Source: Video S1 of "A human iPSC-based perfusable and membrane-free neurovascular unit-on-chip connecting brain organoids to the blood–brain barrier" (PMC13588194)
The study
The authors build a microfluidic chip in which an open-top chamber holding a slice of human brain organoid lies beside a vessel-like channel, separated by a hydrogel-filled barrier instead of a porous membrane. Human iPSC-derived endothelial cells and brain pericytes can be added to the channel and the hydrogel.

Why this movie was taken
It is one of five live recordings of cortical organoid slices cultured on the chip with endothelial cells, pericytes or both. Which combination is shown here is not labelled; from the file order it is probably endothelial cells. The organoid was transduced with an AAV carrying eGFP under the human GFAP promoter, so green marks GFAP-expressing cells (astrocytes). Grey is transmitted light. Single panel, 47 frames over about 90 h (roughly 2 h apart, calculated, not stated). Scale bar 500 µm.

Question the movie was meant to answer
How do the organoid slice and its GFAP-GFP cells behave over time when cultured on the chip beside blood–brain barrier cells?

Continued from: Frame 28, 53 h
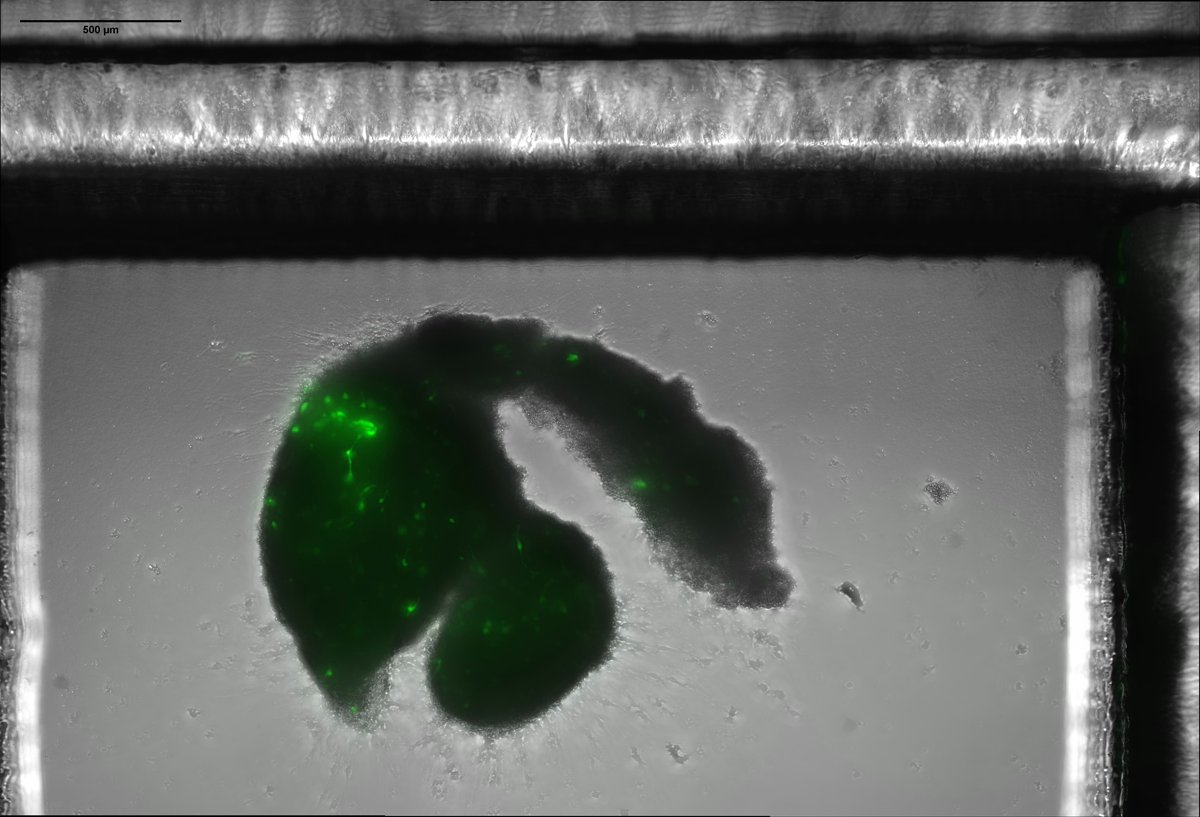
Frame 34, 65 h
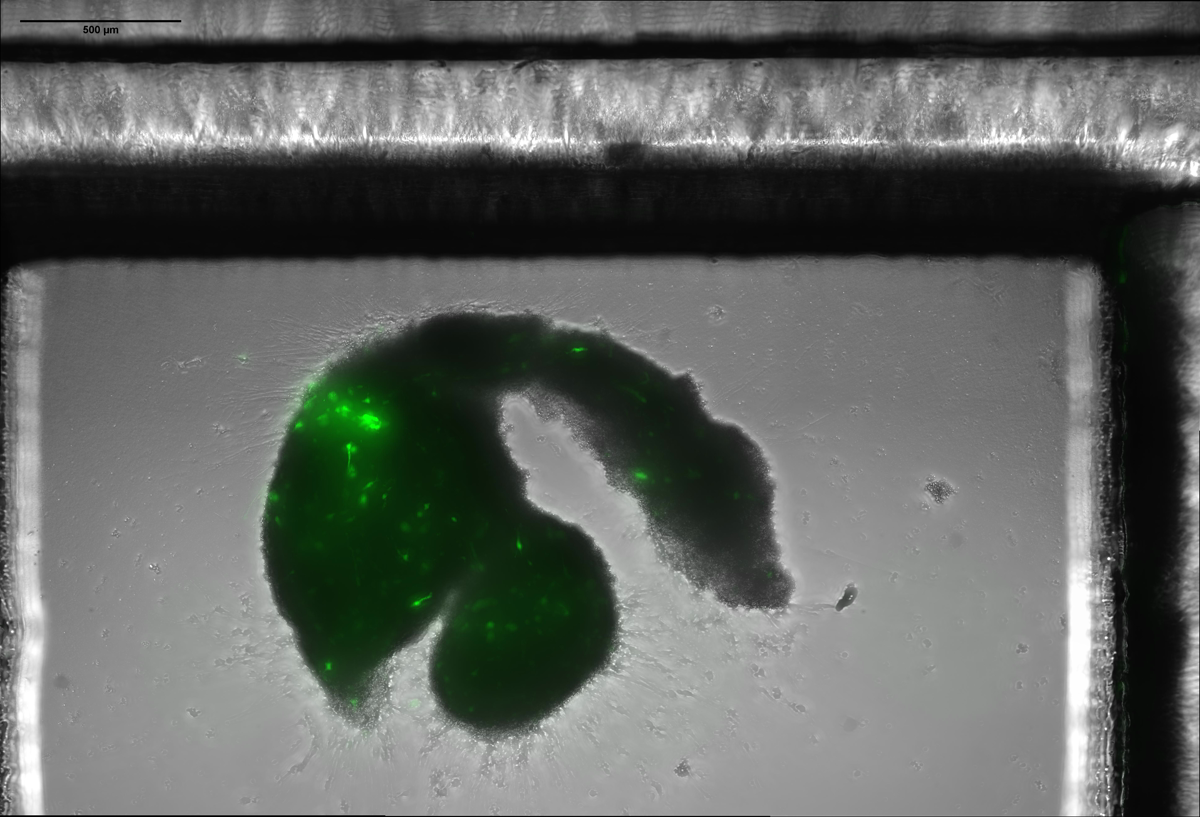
A GFAP-expressing cell now leaves the slice. The spindle-shaped cell on the rounded lobe's cleft wall reaches the tissue edge by about 57-59 h, rounds up and lies out in the open cleft by 61-65 h, about 150 µm from its 53 h position. This is migration, at roughly 13 µm per hour, and it heads away from the vessel. On the largest lobe's outer flank a thin GFP-labelled process also extends beyond the tissue, its tip about 65 µm out.

The slice is also sending out longer, straighter processes. At the outer shoulder they fan roughly 300 µm from the tissue, with a few single cells ahead of most of them, and outgrowth around the rounded lobe lengthens. The GFP spot near the shoulder fan persists and coincides with a cell body, supporting a GFAP-expressing cell there. Growth on sides facing away from the vessel still argues against simple attraction to it.

Most other labelled cells remodel in place. The elongated lobe's upper cell becomes spindle-shaped by about 59 h, while a faint thin process appears deeper in that lobe, newly extended or newly filled with reporter. The cleft cell elongates again, and the shoulder cluster brightens.

Near the apparent gel-channel border, a dark patch darkens again by 57 h and stays, more than 100 µm wide. A patch was there from the start, faded after 27 h, returned around 39-45 h and faded again, so cells or debris are gathering repeatedly at one spot. The loose fragment stops drifting; a fine strand may tether it to the lobe tip.

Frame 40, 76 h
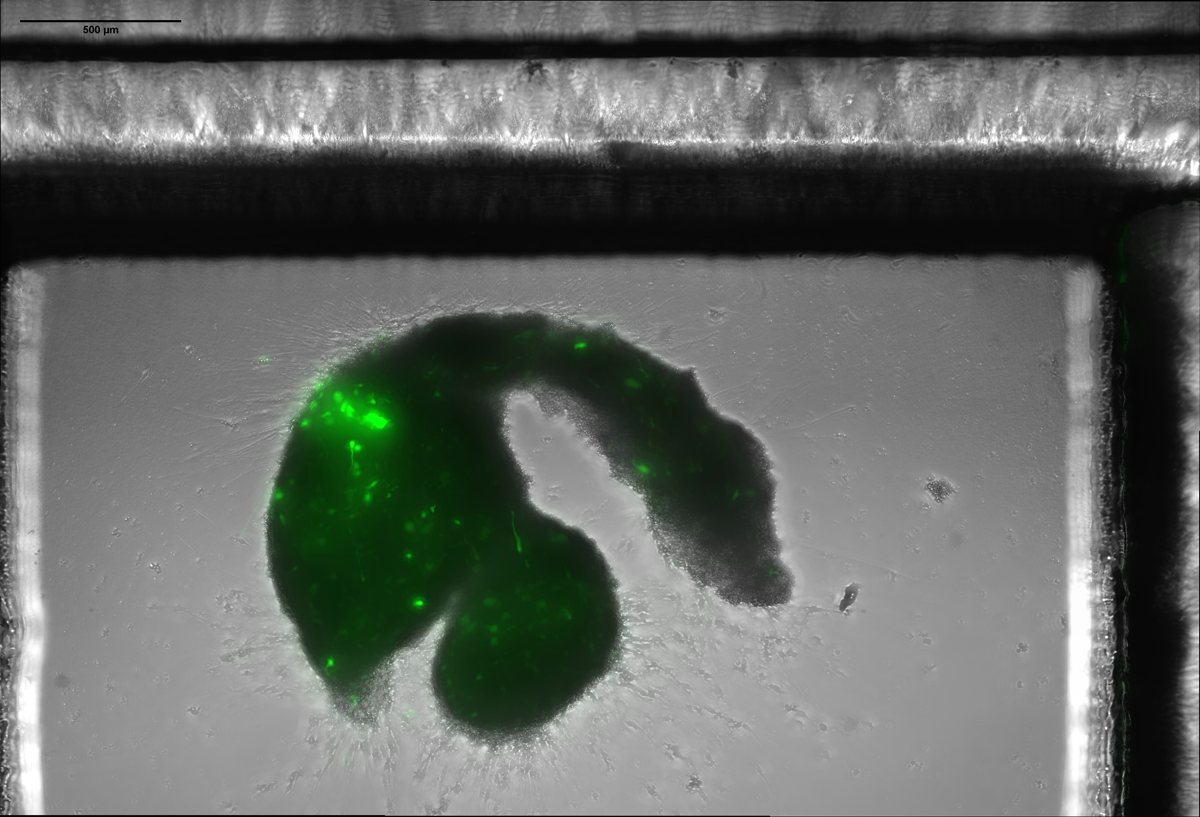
The slice's outgrowth is now spreading from most of its margin. Fine, straight processes lengthen along the vessel-facing edge as well as at the shoulder, and thin strands run roughly 300 µm beyond the elongated lobe's tip, as neurites or glial processes crossing an adhesive floor would. Growth persists around the rounded lobe and the largest lobe's lower edge, so broad extension explains this better than attraction to the vessel.

Some of this outgrowth is glial-labelled. The GFP process on the largest lobe's outer flank lengthens until its tip is about 100 µm from the tissue, and faint GFP strands begin to show outside the vessel-facing edge of the elongated lobe. The labelled cell that left through the cleft moves on by only some 35 µm, so its migration has slowed.

The GFAP-expressing cell where the rounded and largest lobes join stretches into a thin process about 100 µm long, probably real extension, with some GFP filling possible. The cleft cell becomes compact again, and the elongated lobe's upper cell stays in place. The labelled cell in the shoulder outgrowth ends about 50 µm closer to the tissue, so it has reversed its earlier outward course rather than migrating steadily away.

The dark patch at the apparent gel-channel border varies in shape from about 72 h and flattens by 76 h, perhaps cells spreading or debris shifting.

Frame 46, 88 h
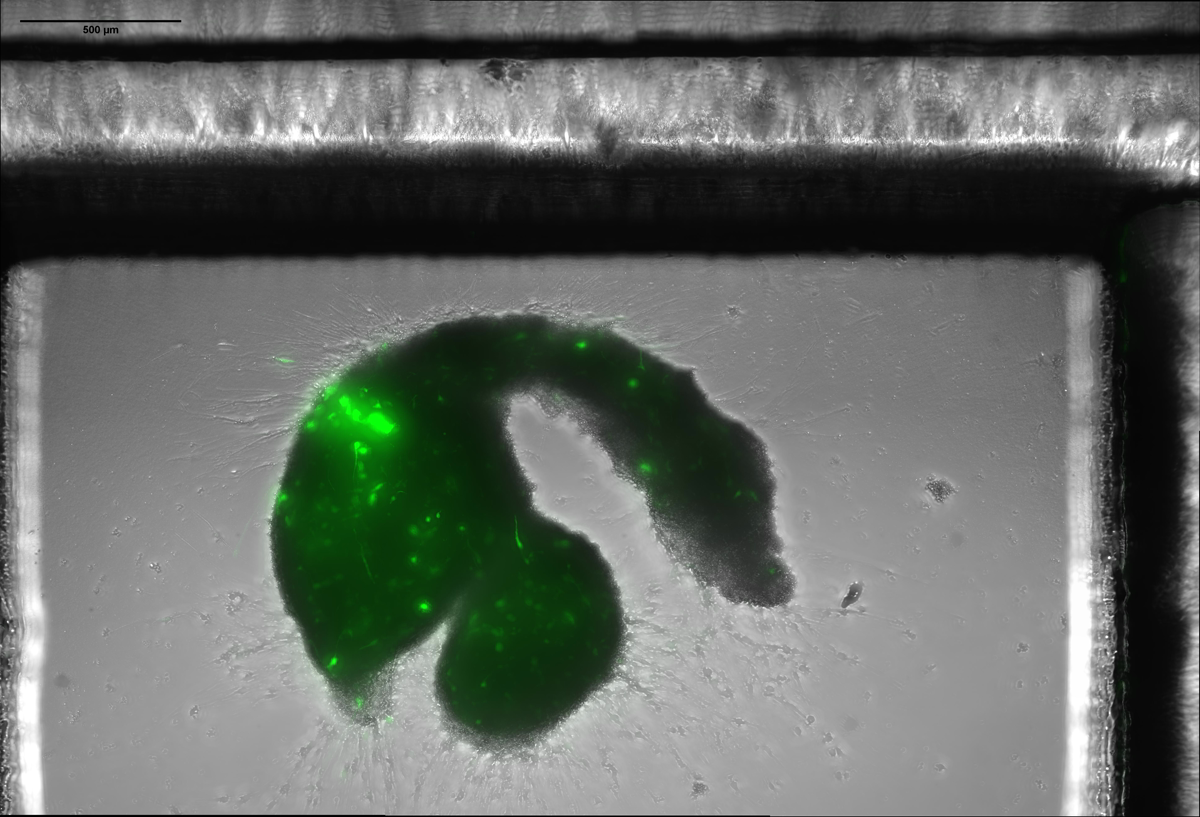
The slice keeps extending processes rather than changing its overall form, and the vessel-facing margin now bears a denser fringe of fine, straight strands. Part of that fringe is GFAP-eGFP-labelled, with thin strands along the elongated lobe's edge, so glial processes contribute to it. The labelled process on the largest lobe's outer flank also lengthens, its tip reaching about 130 µm from the tissue, and a labelled spot lies among the strands below that lobe's lower tip. Outgrowth remains extensive around the rounded lobe, so a specific response to the vessel is still not shown.

The labelled cell in the shoulder outgrowth becomes elongated, clearly spindle-shaped by about 84-86 h, and moves another 40-50 µm or so toward the tissue, beyond the slight tissue shift. The cell that left through the cleft crosses a further 70 µm or so toward the largest lobe's lower tip. Both behave as motile GFAP-expressing cells. In the elongated lobe, the second labelled cell along goes from diffuse and stretched to compact and brighter by about 82 h. The upper cell and cleft cell hold their places, and the thin process where the lobes join persists, suggesting it is fairly stable.

The patch at the apparent gel-channel border nearly disappears at 82 h and returns by 86-88 h, while another near the opposite channel edge grows and shifts along it. Barrier cells may be aggregating, but debris is not excluded.

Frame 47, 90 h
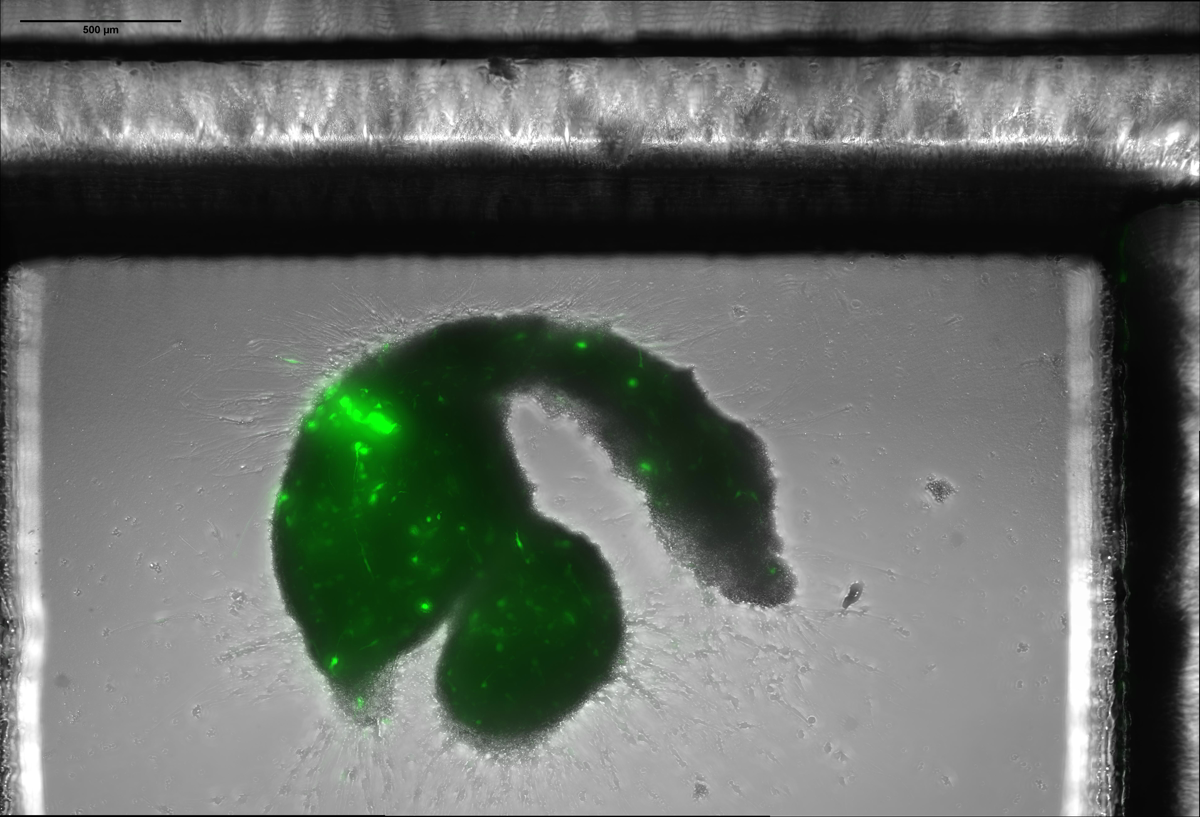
The slice ends the recording attached, with its outgrowth intact; over these 2 h the vessel-facing fringe and the strands beside the elongated lobe gain no clear ground. The GFAP-eGFP cell in the shoulder outgrowth moves roughly 20 µm closer to the tissue while the slice stays put, continuing its inward course and further favouring a motile cell. The thin process where the lobes join now looks shorter and loses its far end, so my earlier reading of it as fairly stable was too strong; retraction is likely, though part may have left focus. Other labelled cells largely hold their places.

The clump at the apparent gel-channel border broadens while the one at the opposite channel edge becomes more compact, so cell rearrangement or loose debris both remain possible.

Over 90 h, the slice kept a living, outgrowing margin. Its GFAP reporter rose mostly in place, but at least one labelled cell migrated out of the tissue, another moved about in the shoulder outgrowth, and labelled processes extended onto the floor. Without a comparison culture, none of this can be credited to barrier cells.

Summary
The cortical organoid slice survives as attached tissue that keeps its lobed form while its margin grows out. At 0 h it is compact, with few GFAP-eGFP cells. Reporter then builds up through 90 h, mainly in cells already in place, as expected while AAV expression rises, and more labelled cells come into view, especially in the largest lobe. Increased GFAP promoter activity or astroglial maturation could contribute.

From about 14-18 h processes and spindle-shaped cells leave the outer shoulder and rounded lobe. They reach roughly 300 µm at the shoulder by 65 h, and fringe most of the margin, including the vessel-facing edge, by 76-90 h. Most outgrowth has no clear GFP and could be neurites, untransduced glia or progenitors. Some is labelled: a cell in the shoulder outgrowth from about 20-22 h, a cell that leaves through the cleft at about 57-61 h, a process on the outer flank, and faint strands outside the vessel-facing edge from about 76 h.

Most labelled cells remodel locally, extending and retracting. The open gel interface was designed to let barrier cells and tissue exchange signals; this movie cannot show that exchange.

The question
The movie answers it partly. The slice stays attached, keeps its shape and sends out cells and processes (compare 0, 25, 65 and 90 h), so at least its margin remains alive and motile. GFAP-eGFP cells become brighter and more numerous to view (0, 41 and 90 h), mostly holding position while changing shape; a few migrate, and labelled processes cross the floor.

It does not show that barrier cells cause any of this. Outgrowth faces toward and away from the vessel, the cell that leaves through the cleft moves away from it, and no labelled cell is seen reaching it. The barrier cells are not identifiable, the condition is unlabelled and no slice-only control appears here. The study's sibling recordings, also unlabelled by condition, show reporter rising too; in one, a slice touching the chamber wall sends labelled processes beyond it. Reporter brightness cannot count new astrocytes or reveal health deep in the tissue.

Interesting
First, two GFAP-eGFP cells move outside or out of the tissue. One slides along the rounded lobe's cleft wall from about 41 h, exits at about 57-61 h and crosses toward the largest lobe's lower tip, some 350 µm in all by 88 h. The other, in the shoulder outgrowth, moves out to about 230 µm from the tissue by 55-65 h, then returns to about 150 µm by 90 h, perhaps along existing processes. Confidence is high for the movements, lower for identity; astrocyte and radial glia markers plus a nuclear label would test it.

Second, several labelled cells, including the cleft cell and both main cells of the elongated lobe, repeatedly lengthen and compact. This could be environmental probing or progenitor-like behaviour. Confidence is fairly high for the shape change, low for its purpose; confocal imaging with lineage markers, then cytoskeletal inhibitors, would test it.

Third, shoulder outgrowth is long and straight, whereas the rounded lobe's is shorter and clumpier. Different cell types or local adhesion could explain this. Confidence is moderate; staining for neuronal and glial markers, and rotating slices relative to the vessel, would distinguish them.

